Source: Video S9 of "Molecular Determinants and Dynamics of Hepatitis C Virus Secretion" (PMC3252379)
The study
The authors combine an RNAi analysis of host membrane-trafficking genes with live imaging of the hepatitis C virus (HCV) core protein in Huh-7.5 human hepatoma cells, to study how the virus leaves the cell.

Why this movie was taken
It is one of a set that images core alongside different host markers. Cells were electroporated with RNA of an infectious HCV carrying a tetracysteine tag in core (TC-core). At 72 hours they were stained with the biarsenical dye ReAsH (red, TC-core), incubated with Alexa Fluor 488 transferrin (green, used as a marker of the recycling endosome) and imaged immediately. Spinning disk confocal, 100x objective, 37°C; alternating 200 ms red and green exposures, taken every 2 s. The file is a single small two-colour panel (58 by 58 pixels, 93 frames), apparently a crop from a larger cell image. No clock or scale bar is visible in the frames supplied, and the pixel size is not given. ReAsH signal is reported to photobleach quickly.

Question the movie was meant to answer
How do red TC-core puncta and green transferrin-labelled structures behave over time, and what is their spatial relationship to each other?

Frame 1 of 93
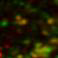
This is a small patch of cytoplasm in an infected hepatoma cell, where two membrane routes may meet. HCV core is made at the ER and gathers on lipid droplets, and new particles assemble nearby before leaving through the secretory pathway. Transferrin travels from outside: its receptor carries it in through clathrin-coated pits to sorting endosomes, where it gives up its iron, and then back to the surface directly or through recycling endosomes. Labelled transferrin therefore marks recycling endosomes, but can also fill earlier ones. The experiment asks whether core, possibly within virions, travels with these carriers on its way out.

At the start, the two cargoes already overlap in part. A close pair of puncta and a solitary punctum at similar height carry both TC-core and transferrin, while one bright endosome beside the pair carries mostly transferrin and a core-rich structure at the crop's edge shows little. The largest transferrin-rich cluster, probably several crowded endosomes or tubules, contains core unevenly. Core is thus associated with only some of the transferrin compartment. Overlap in one blurred, compressed frame could mean shared membranes or mere proximity; moving together over time would be stronger evidence, though even that would not show whether the core is in a virion.

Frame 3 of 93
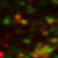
Transferrin endosomes and core-bearing structures are behaving differently over these 4 s. The transferrin-rich endosome beside the core-positive pair shifts about its own radius, in two short steps that change direction, and ends closer to the pair. The pair and the solitary double-positive punctum hold their places, so this is movement of one organelle, not drift of the cell. Early and recycling endosomes usually make such short moves on microtubules, pulled by dynein or kinesin between pauses, but a tethered endosome jostling in crowded cytoplasm could look the same over three frames.

The endosome picks up no visible core as it nears the pair, so closeness alone has not mixed the cargoes. The pair's two signals stay together while it is still, which fits a shared or tethered compartment but does not yet test co-transport. Its apparent gain in core relative to transferrin, like the cluster's changing mix, varies between neighbouring frames and should not be read as cargo transfer.

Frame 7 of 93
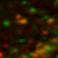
Transferrin carriers keep moving while most core-bearing structures stay put, so the two cargoes' dynamics separate further over these 8 s. The clearest traveller is the small transferrin punctum midway between the core-positive pair and the large cluster. It rests for about 4 s, then runs sideways by nearly its own width in the next 4 s. Its signal was mixed at first but is now almost purely transferrin, and a faint core-like trace remains behind it. That suggests two neighbouring structures had overlapped within the blur, although the trace is still faint. A run after a rest fits a motor-driven endosome on a microtubule, but the motors are not seen.

Above the pair, a transferrin structure that was barely detectable brightens over the last two frames, without visible core. It probably came into focus or gathered nearby carriers; new uptake is not shown. The bright endosome makes one small step early, then stays, so its approach to the pair has not continued. The pair and the solitary double-positive punctum keep both cargoes without travelling, leaving co-transport untested.

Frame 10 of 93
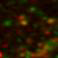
The core-positive pair, stationary until now, changes arrangement, giving a first weak hint of the two cargoes moving together. Its larger member creeps a fraction of its width over these 6 s, with core and transferrin still superimposed. The core-richer member stays almost still, then steps sideways in the last 2 s, so the two now sit nearly in line. They probably are separate, loosely linked or neighbouring carriers rather than one rigid body, but so short a move could equally be jostling.

In the large cluster, the transferrin-rich end reaches toward a neighbouring core-positive structure while the core-rich stretch stays behind, suggesting that transferrin tubules or vesicles rearrange beside core more than with it. The small transferrin traveller shifts further and fades, but the faint core trace persists, supporting the view that they were separate structures. The transferrin structure that brightened earlier dims and recovers within 4 s, which favours focus over uptake. The solitary double-positive punctum stays put.

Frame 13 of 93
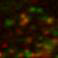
The core-positive pair pulls into a new shape, and its larger member no longer looks like one uniform carrier. Over these 6 s a part carrying both cargoes shifts sideways and toward its smaller neighbour, while a core-richer part stays closer to the original site, leaving three touching lobes. This could be an endosome stretching or beginning to divide, or two blurred-together carriers sliding apart. Core and transferrin shift together in the displaced lobe, modestly strengthening the hint of co-movement, but sequential exposures can offset the two signals on a moving object. The smaller member's move from core-rich to mixed is within colour flicker, so it does not show cargo transfer.

Above the pair, a second transferrin punctum emerges where there was only diffuse signal and closes on the first until they nearly touch, without visible core. Docking is possible; fusion is not shown. The large cluster's transferrin-rich extension fades, by retraction or leaving focus. The solitary double-positive punctum barely shifts.

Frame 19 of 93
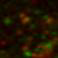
The core-positive pair settles rather than splitting. Within 2 s its three lobes resolve into two, and the larger member then stays elongated beside its smaller partner, with both cargoes in each, for the next 10 s. The lagging core-richer part probably caught up with the displaced lobe, so stretching or overlapping carriers now seem likelier than division. This keeps shared movement possible, but the move was short.

The core-rich structure at the crop's edge, already weakening, disappears within the first 4 to 6 s. Core elsewhere barely dims in that time, so it more probably left the crop or the focal plane than bleached; release is not shown. The nearest core punctum, also without visible transferrin, creeps about half its width toward the edge in the first 4 s, then largely stops. Core structures can thus shift without detectable transferrin, though jostling could suffice.

The two transferrin puncta above the pair separate slightly, then fade, weakening the docking idea. Near the large cluster, a core-bearing structure becomes distinct beside a bright transferrin endosome in the last 4 s. The two touch without their signals merging, so proximity alone is shown. The solitary double-positive punctum remains in place.

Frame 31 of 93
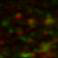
The core-positive pair finally comes apart, giving the best evidence so far that core and transferrin can move together. For about 20 s the larger member rounds up from its elongated shape while its smaller partner inches away. Then, within 4 s, the larger member jumps roughly its own width away, still carrying both signals and leaving its former site dark. The pause followed by a fast run suits motor transport along a microtubule after a loose contact gave way, and argues that the two were separate carriers. It is still a single step.

The jump carries it up to a transferrin punctum that had appeared nearby; only a faint transferrin-bearing tail now lies there, so contact is possible but fusion is unproven.

The solitary punctum stays put but becomes richer in transferrin, and remains so, after a transferrin structure closes alongside. Overlap or delivery could explain this; ReAsH bleaching may contribute, though the travelling carrier remains core-rich.

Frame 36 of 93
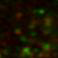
The carrier that jumped now separates into its two cargoes, weakening the earlier case for co-transport. Over about 6 s the transferrin signal settles close to where a transferrin punctum already sat before the carrier arrived, while a core-rich part with little transferrin becomes distinct beside it; both dim. Membranes could have sorted the cargoes apart, but a core-bearing carrier overlapping a resident endosome is now the simpler reading. Coarse colour compression limits how exactly the two parts can be placed.

Elsewhere the reverse happens: a small transferrin endosome closes on a nearby core-bearing structure within about 4 s and stays against it for the rest of the interval. Their signals remain partly offset, so this is contact or possible docking, not shown fusion.

The bright core-free endosome that had sat beside the pair from the start vanishes within the first 2 s, too suddenly for bleaching; it probably left the plane or the crop, or broke up. Above the separated carrier, a core-free transferrin structure lengthens, briefly shows two linked swellings, then gathers into one bright punctum at its far end. This would fit a recycling tubule retracting, or small carriers converging. Core dims at several sites, including the travelling carrier's former partner, probably partly from ReAsH bleaching, so a shift toward transferrin alone does not show core leaving.

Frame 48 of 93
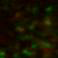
Transferrin endosomes remodel and disperse over these 24 s, while most core-bearing structures stay nearly still. The core-free endosome above the separated carrier stretches again, leaves a fainter transferrin spot behind, and its brighter part moves off in the last 4 to 6 s. Its earlier gathering into one punctum was therefore temporary; a recycling tubule dividing would fit, as would neighbouring carriers parting.

The transferrin endosome that closed on a core-bearing structure does not disperse. The two stay together throughout and creep about half a width with both signals in the last 16 s, so this contact now looks more like docking than a chance pass, though a shared membrane is unproven. Beneath them, a separate core-free endosome loses its compact shape within about 4 s and spreads sideways into a dim streak, by tubulation or blurred motion. A small transferrin punctum appears between that streak and the large bright endosome and shifts sideways, without clear core or approach.

The separated carrier leaves a compact transferrin punctum that holds its place, and core does not visibly return to it, so the two probably were not firmly linked. In other work, core on large lipid droplets was immobile while droplet-free core puncta ran along microtubules (PMC3197604). The still core structures here could be droplet-bound, but no droplet marker tests that.

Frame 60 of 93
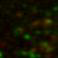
Transferrin membranes again reorganize faster than core-bearing ones, and at least one apparent dispersal reverses. The dim streak beneath the docked, mixed structure persists for about 8 s, gathers briefly, loosens again, and by 16 s has given way to a bright, compact, core-free endosome that stays nearly still. A tubule may have retracted after one false start, or carriers may have converged, but arrival from another focal plane would look similar. The small punctum below the streak vanishes well before this, so its delivery there is unsupported. The mixed structure above stays in place with its transferrin still partly offset from its core, so that contact is lasting. The transferrin punctum left by the separated carrier fades in the first half of the interval.

The core-free endosome that was leaving jumps roughly its own width within 4 s, slips partway back, then moves outward again. Such reversals suit opposing motors on a microtubule, though not exclusively.

The brightest double-positive punctum, the solitary one followed from the start, stays almost in place, while a core-rich band becomes clearer between it and a neighbouring core-bearing structure. A membrane bridge or crowded neighbours could explain this, and the band's sharp ends coincide with compression blocks, so its extent is uncertain. A largely transferrin-free core punctum also holds position while dimming, possibly through bleaching. Sustained co-transport remains unseen.

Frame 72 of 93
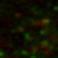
Core and transferrin make a slow shared shift, although most of the remodelling is still in transferrin membranes. The brightest double-positive punctum stays nearly still for about 6 s. Over the next 14 s it slides about its own radius toward the core-rich band, both signals moving together, and then pauses. During this slide, a largely core-free transferrin punctum nearby steps the opposite way, so cell drift cannot explain either move. The shift suits one carrier or two tethered ones, but it is too slow and short to show a transport run.

The docked, mixed structure holds both signals for most of the interval, with transferrin on one side and core on the other. In the last 4 s its transferrin weakens and a faint transferrin punctum appears just outside it, so the long contact may be ending.

The compact core-free endosome dims within about 8 s and draws out into an oblique streak, then a more upright one. It may be tubulating, or turning and tilting out of focus. The bright transferrin membranes at the crop's lower border also shrink, perhaps by dispersing or leaving the plane. The core-free endosome that earlier moved outward now only wavers. The isolated core punctum stays put, still without clear transferrin.

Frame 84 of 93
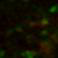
A long contact between core and transferrin comes apart. Within the first 4 s a transferrin punctum stands clear of the mixed structure that an endosome had joined about 80 s earlier, ending nearly two widths away without visible core. The structure left behind stays put and is core-richer for several frames. Bleaching cannot enrich core, so this looks like undocking or membrane sorting, although it is not certain that the departing membrane is the one that arrived.

Transferrin endosomes meanwhile crowd around the brightest core-positive punctum, which becomes richer in transferrin while barely moving. A core-free endosome above it moves inward over about 8 s. A second appears beside it by about 12 s and edges toward the core-positive punctum, then fades as that punctum's transferrin signal strengthens. Delivery by fusion or a contact would fit, but no merger is seen, and focus or overlap plus ReAsH bleaching could give the same shift. In the last 4 s, a single bright endosome replaces the outer one, by convergence, arrival or refocusing.

Another transferrin punctum briefly appears beside the far end of the core-rich band; the band itself largely stays put. The streaked endosome compacts, then vanishes, while transferrin membranes at the crop's lower border brighten again. The isolated core punctum disappears within about 2 s early in the interval, too abruptly for bleaching alone; it probably left the plane or moved away, and secretion is not shown.

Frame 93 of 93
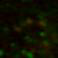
The brightest core-positive punctum keeps its transferrin-rich character almost to the end, about 20 s in all, so its enrichment outlasts the passing endosomes. It first stretches upward with both signals, keeping its base nearly in place, and a faint transferrin spot ends just above it. It looks core-richer only in the final frame, which colour flicker alone could produce, so loss of transferrin is not established. Delivery, lasting overlap and a greater loss of ReAsH signal all remain possible.

The bright core-free endosome above it heads out of the crop within about 2 s and is nearly gone by 6 s, without visible core. That speed suits motor transport, and it leaves its core-positive neighbour behind. The far end of the core-rich band shifts most of its width in about 8 s, and the brightest punctum slides a shorter way in the same direction at the same time. The far end finishes as a distinct mixed punctum as the band between dims, which favours neighbouring structures, perhaps tethered or on one track, over a stable bridge.

Over the whole movie, then, the cargoes repeatedly meet, sometimes stay in contact for a minute or more and sometimes share short steps or a slow creep. Transferrin membranes turn over faster, and directed, sustained co-transport or virion release is not shown.

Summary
Infected hepatoma cells carry two cargoes here. HCV core, made at the ER, marks assembly sites, virions or other core pools, while internalized transferrin passes through sorting and recycling endosomes. Over about 184 s these routes met repeatedly without merging into one stable compartment.

At the start, a close pair and a solitary punctum carried both cargoes beside core-free endosomes. The pair rearranged at 18–36 s. By 60 s its larger member had jumped about its own width with both signals, but by 70 s core and transferrin had separated, with transferrin where an endosome already sat. Another transferrin endosome joined a core-bearing structure at about 64 s; the two stayed together for over 70 s, until a transferrin punctum moved clear at 142–148 s. Transferrin endosomes stretched, compacted, reversed and dispersed, probably through tubulation and microtubule motors, although focus changes contribute. The solitary mixed punctum crept more than its own width over the movie, keeping both signals, and was transferrin-richer from about 160 s. Core dimmed overall, probably in large part through ReAsH bleaching. In the study's nocodazole movie, core signal falls by about four-fifths while most puncta hold still. A few core structures vanished too abruptly for bleaching, but leaving the plane or crop explains that as well as secretion would.

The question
The movie answers this partly. Core and transferrin overlap in some structures and stay apart in others (frames 1 and 10). Transferrin membranes move and reshape often, while core-bearing structures pause for long periods, creep and occasionally step. Brief shared movement appears by frame 31, and a slow shared shift by frame 72. Separation of the jumping carrier by frame 36 argues against firm linkage there, while one contact lasts from about frame 33 to 71. The relationship is therefore partial and mostly reversible. Directed, sustained co-transport is not shown. Blur, coarse colour compression, sequential exposures and bleaching prevent distinguishing a shared membrane from close neighbours, and core alone does not identify a virion. Other work also cautions against reading this as an exit route: HCV replication can impair transferrin-receptor recycling (PMC7026371), and another group found that interfering with Rab11 did not change HCV release (PMC4984645).

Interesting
First, the carrier that jumped and then separated its cargoes (frames 31–36) landed beside a transferrin punctum already present. Chance overlap is the simpler reading, sorting of core from recycling membrane the more interesting one. Confidence in the separation is moderate, in sorting low. Simultaneous two-colour volumetric imaging, with Rab11 and E2 labels, could test this.

Second, a transferrin endosome joined a core-bearing structure, stayed over 70 s with its signal often offset to one side, and then a transferrin punctum left while the remaining structure became core-richer (frames 31–76). This suggests docking and undocking of distinct membranes. Confidence in the contact is moderate, in the identity of the departing membrane low. A fusion reporter, endosomal tether or SNARE perturbation, or correlative electron microscopy would help.

Third, the solitary mixed punctum and the core-positive punctum across the core-rich band both move a little over one width the same way between frames 60 and 93, with similar spacing, while transferrin structures nearby do not follow. They may share a tether, such as an ER or lipid-droplet surface, or a microtubule, although local cytoplasmic flow is a concern. Confidence is low to moderate. ER and lipid-droplet labels, pairwise tracking and nocodazole could separate these explanations.

